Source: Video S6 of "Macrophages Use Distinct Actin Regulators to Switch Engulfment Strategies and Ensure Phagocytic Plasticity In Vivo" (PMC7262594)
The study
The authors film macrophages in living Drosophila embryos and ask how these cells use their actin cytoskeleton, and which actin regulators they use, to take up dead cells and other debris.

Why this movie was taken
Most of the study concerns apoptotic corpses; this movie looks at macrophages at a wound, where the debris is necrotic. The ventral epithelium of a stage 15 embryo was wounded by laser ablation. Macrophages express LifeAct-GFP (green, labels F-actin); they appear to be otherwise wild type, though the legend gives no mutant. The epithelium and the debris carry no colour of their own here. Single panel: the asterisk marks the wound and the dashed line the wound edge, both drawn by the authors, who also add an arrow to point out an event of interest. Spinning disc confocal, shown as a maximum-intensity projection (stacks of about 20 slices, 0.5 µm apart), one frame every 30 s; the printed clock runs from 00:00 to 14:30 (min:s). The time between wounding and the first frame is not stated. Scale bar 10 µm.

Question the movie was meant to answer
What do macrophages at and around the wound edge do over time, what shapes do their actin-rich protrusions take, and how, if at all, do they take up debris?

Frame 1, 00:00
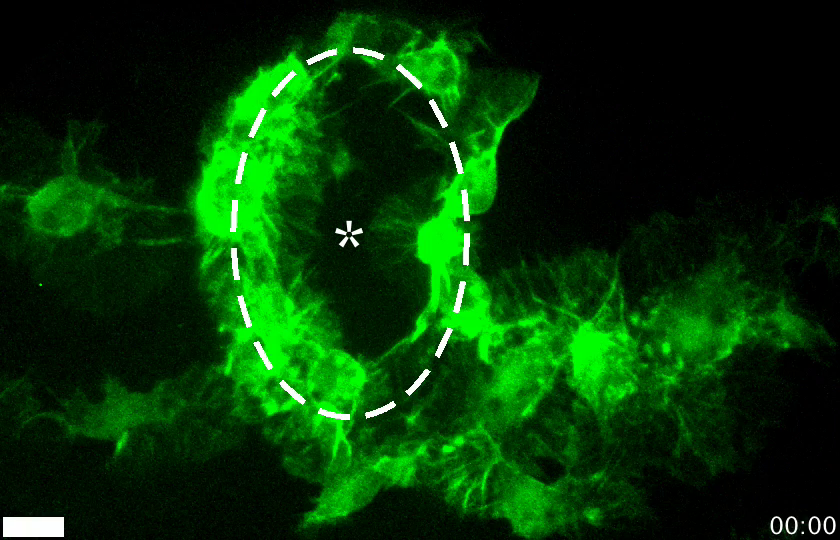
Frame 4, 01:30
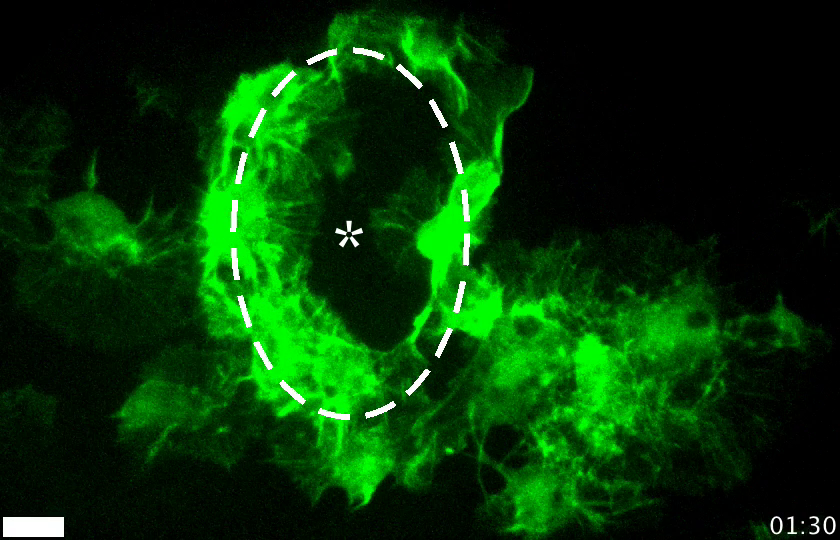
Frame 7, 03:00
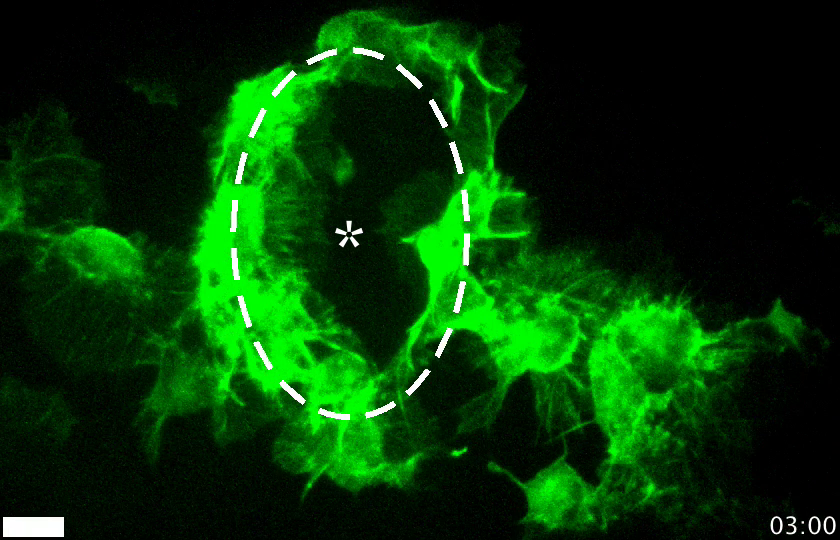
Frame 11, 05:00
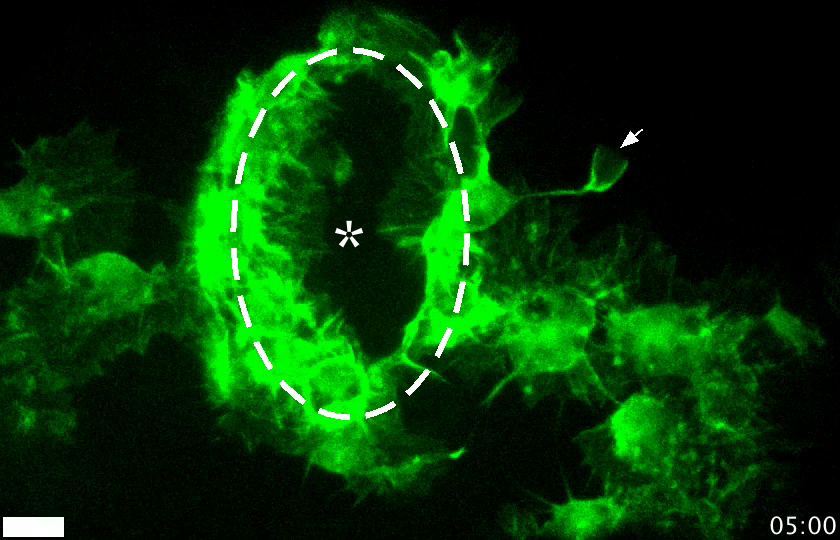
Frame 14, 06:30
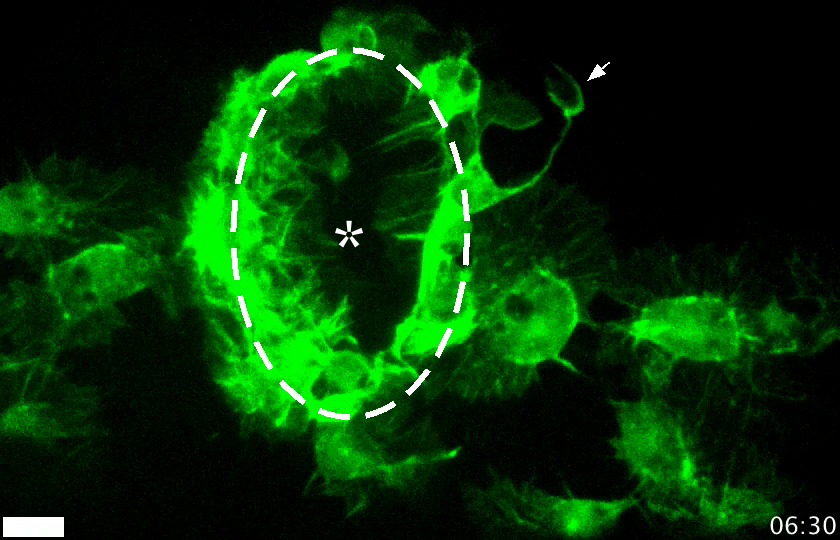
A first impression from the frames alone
Two separate spikes become the sides of a cup while their bases merge into one stalk. Seen: two straight spikes about 7 µm apart with a faint sheet between them (03:00-03:30) become a forked cup on a single stalk by 04:00, and the stalk is thin and long by 05:00. Known: phagocytic cups are usually described as rising around a particle close to the cell body, and fly macrophages can also capture debris with filopods. Inference: the cup starts as a ribbed lamella whose base narrows and zips together. A distal sheet would survive while the proximal sheet is lost, so cup and stalk would come from one structure rather than from a filopod that later grows a cup. The authors' arrow marks the cup, but this order of assembly seems the more informative part.

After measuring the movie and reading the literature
One stalked cup began as a ribbed sheet
In one fly macrophage at a wound, the long-handled cup that the authors call a phagocytic filopod started as a small two-ribbed sheet whose base narrowed to a thin stalk, although other stalked cups in the same paper's movies began as a finger.

Macrophages reach distant debris with what this paper calls phagocytic filopods: thin fingers bearing a cup. The arrowed cell in Video S6 is the wound example. How that shape arises is not shown in the paper, whose still is the finished form and whose drawing is a ready-made shaft splaying into a cup.

The decisive tests cannot be run here: fast volumes, a membrane marker, and tagged Ena, Fascin or Arp2/3. What follows is shape at 30 s steps in one projection.

The observation holds, for one event. At 02:00-02:30 the cell carries a faint lamella and no filopod. At 03:00 two spikes flank a sheet, 6.7 µm apart at the base; at 03:30 the bases are 3.3 µm apart and the tips 5.3 µm. At 04:00 the bases are one neck and a two-ribbed fork sits on a 4.3 µm stalk, 12.5 µm long by 05:00. No frame is duplicated or misplaced.

The interpretation is half right. One ribbed lamella giving both cup and stalk is the simplest reading here. Zipping as the source of the stalk is weakly supported: from 04:00 to 05:00 the stalk gains 8.2 µm while the ribs lose 1.0 and 2.9 µm, and stalk F-actin stays at 14-65% of the rib sum. A pinched and stretched neck fits better, but zipping balanced by tip growth remains possible. After 03:30 the upper rib is no brighter than the edge of a curved sheet would be, so 'two bundles' is secure only in that earlier frame, and clipped pixels limit even this.

It is not a rule. Among eight stalked events followed in five movies, one is cleanly sheet-first (this one), four are partial (another cell in S6, two events in S5, one in S8), and three are filopod-first: scar S4, slit S7 and one wild-type event in S5. S3 showed no stalk in sampled frames. I first saw a contrast between wild type and scar; the S5 and S7 events remove it.

The nearest paper on mechanism, from the same laboratory, describes Fascin bundles in these cells coalescing from Ena-capped tips downwards. Here bases join first, but without a bundle marker. The source paper already reports Arp3, Ena and Dia in wild-type stalked cups and an 'ambiguous' mixed class. My searches found no account of a stalk made by narrowing a lamella, within open-access abstracts only.

What remains new is one event's order of assembly. Uptake is not demonstrated, as debris is unlabelled.

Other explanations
1. Edges of a curved lamella seen in projection. For: the upper rib/sheet ratio in frames 9-10 (2.2-2.5), and one rib in frame 11, match a hollow wall. Against: both ribs exceed the model in frame 8, the lower also in frames 9-10, though display contrast can inflate ratios. About 20% for both ribs, 40% for the upper one. The sheet-first order would survive this rival; 'two spikes' would not.

2. One rib becomes the stalk and the other is a side branch. For: in frame 9 the lower rib is the brighter, straight continuation of the stalk; stalk actin resembles one rib, not two. Against: the base gap closes progressively over frames 7-9. About 25%.

3. A new filopod appears in the unseen 30 s and carries a new cup. For: the lower tip moved about 7.5 µm in that gap; filopod-first occurs in 3 of 8 events. Against: a two-ribbed fork with sheet and similar rib length lies on both sides of the gap. About 15%.

4. The spikes belong to different cells. Against: both rise from one cell border in frame 8 and feed one stalk. About 5%.

5. Focus, drift or splicing. Against: no duplicate or jump. Under 3%. Movement in depth could still distort lengths.

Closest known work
PMC7262594 (source, opened): the same event and final shape, cup walls splaying from one shaft (Fig. 3E). What is left as new: the order seen in one event, sheet and ribs before stalk.

PMC6432709 (opened; nearest for mechanism): in the same cell type, lamellipodial Fascin bundles coalesce zipper-like from Ena-capped tips downwards. Here the bases join while tips stay apart, but no bundle marker was used, so this is a difference in appearance only. No cup or stalk in the passages read.

PMC2910478 (opened; B16F1 cells): lateral filopodia converge and merge; the product is an actin arc moving into the cell, not an outward stalk.

PMC3791455 (opened): filopod then lamellipod capture bacteria; filopod first.

PMC8355319 (abstract only): ruffles making macropinosomes; no stalk in the abstract.

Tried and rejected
Claim that scar mutants build filopod-first while wild type builds sheet-first: withdrawn, because wild-type S5 frames 18-21 and slit S7 frames 25-53 are also filopod-first. Claim that S8 repeats the order clearly: withdrawn to partial, because a thin forked tip is present at frame 12. Stalk as the sum of two zipped bundles: not supported, 14-65% of the rib sum, but clipping and actin turnover weaken the test. Hollow-wall model: rejected for frame 8, not for the upper rib later. Engulfed material: not seen, since debris is unlabelled; the cup shrinks back and a ring-like outline lies at the margin by frames 26-30, so uptake is not shown. Held frames in S8 were counted once.

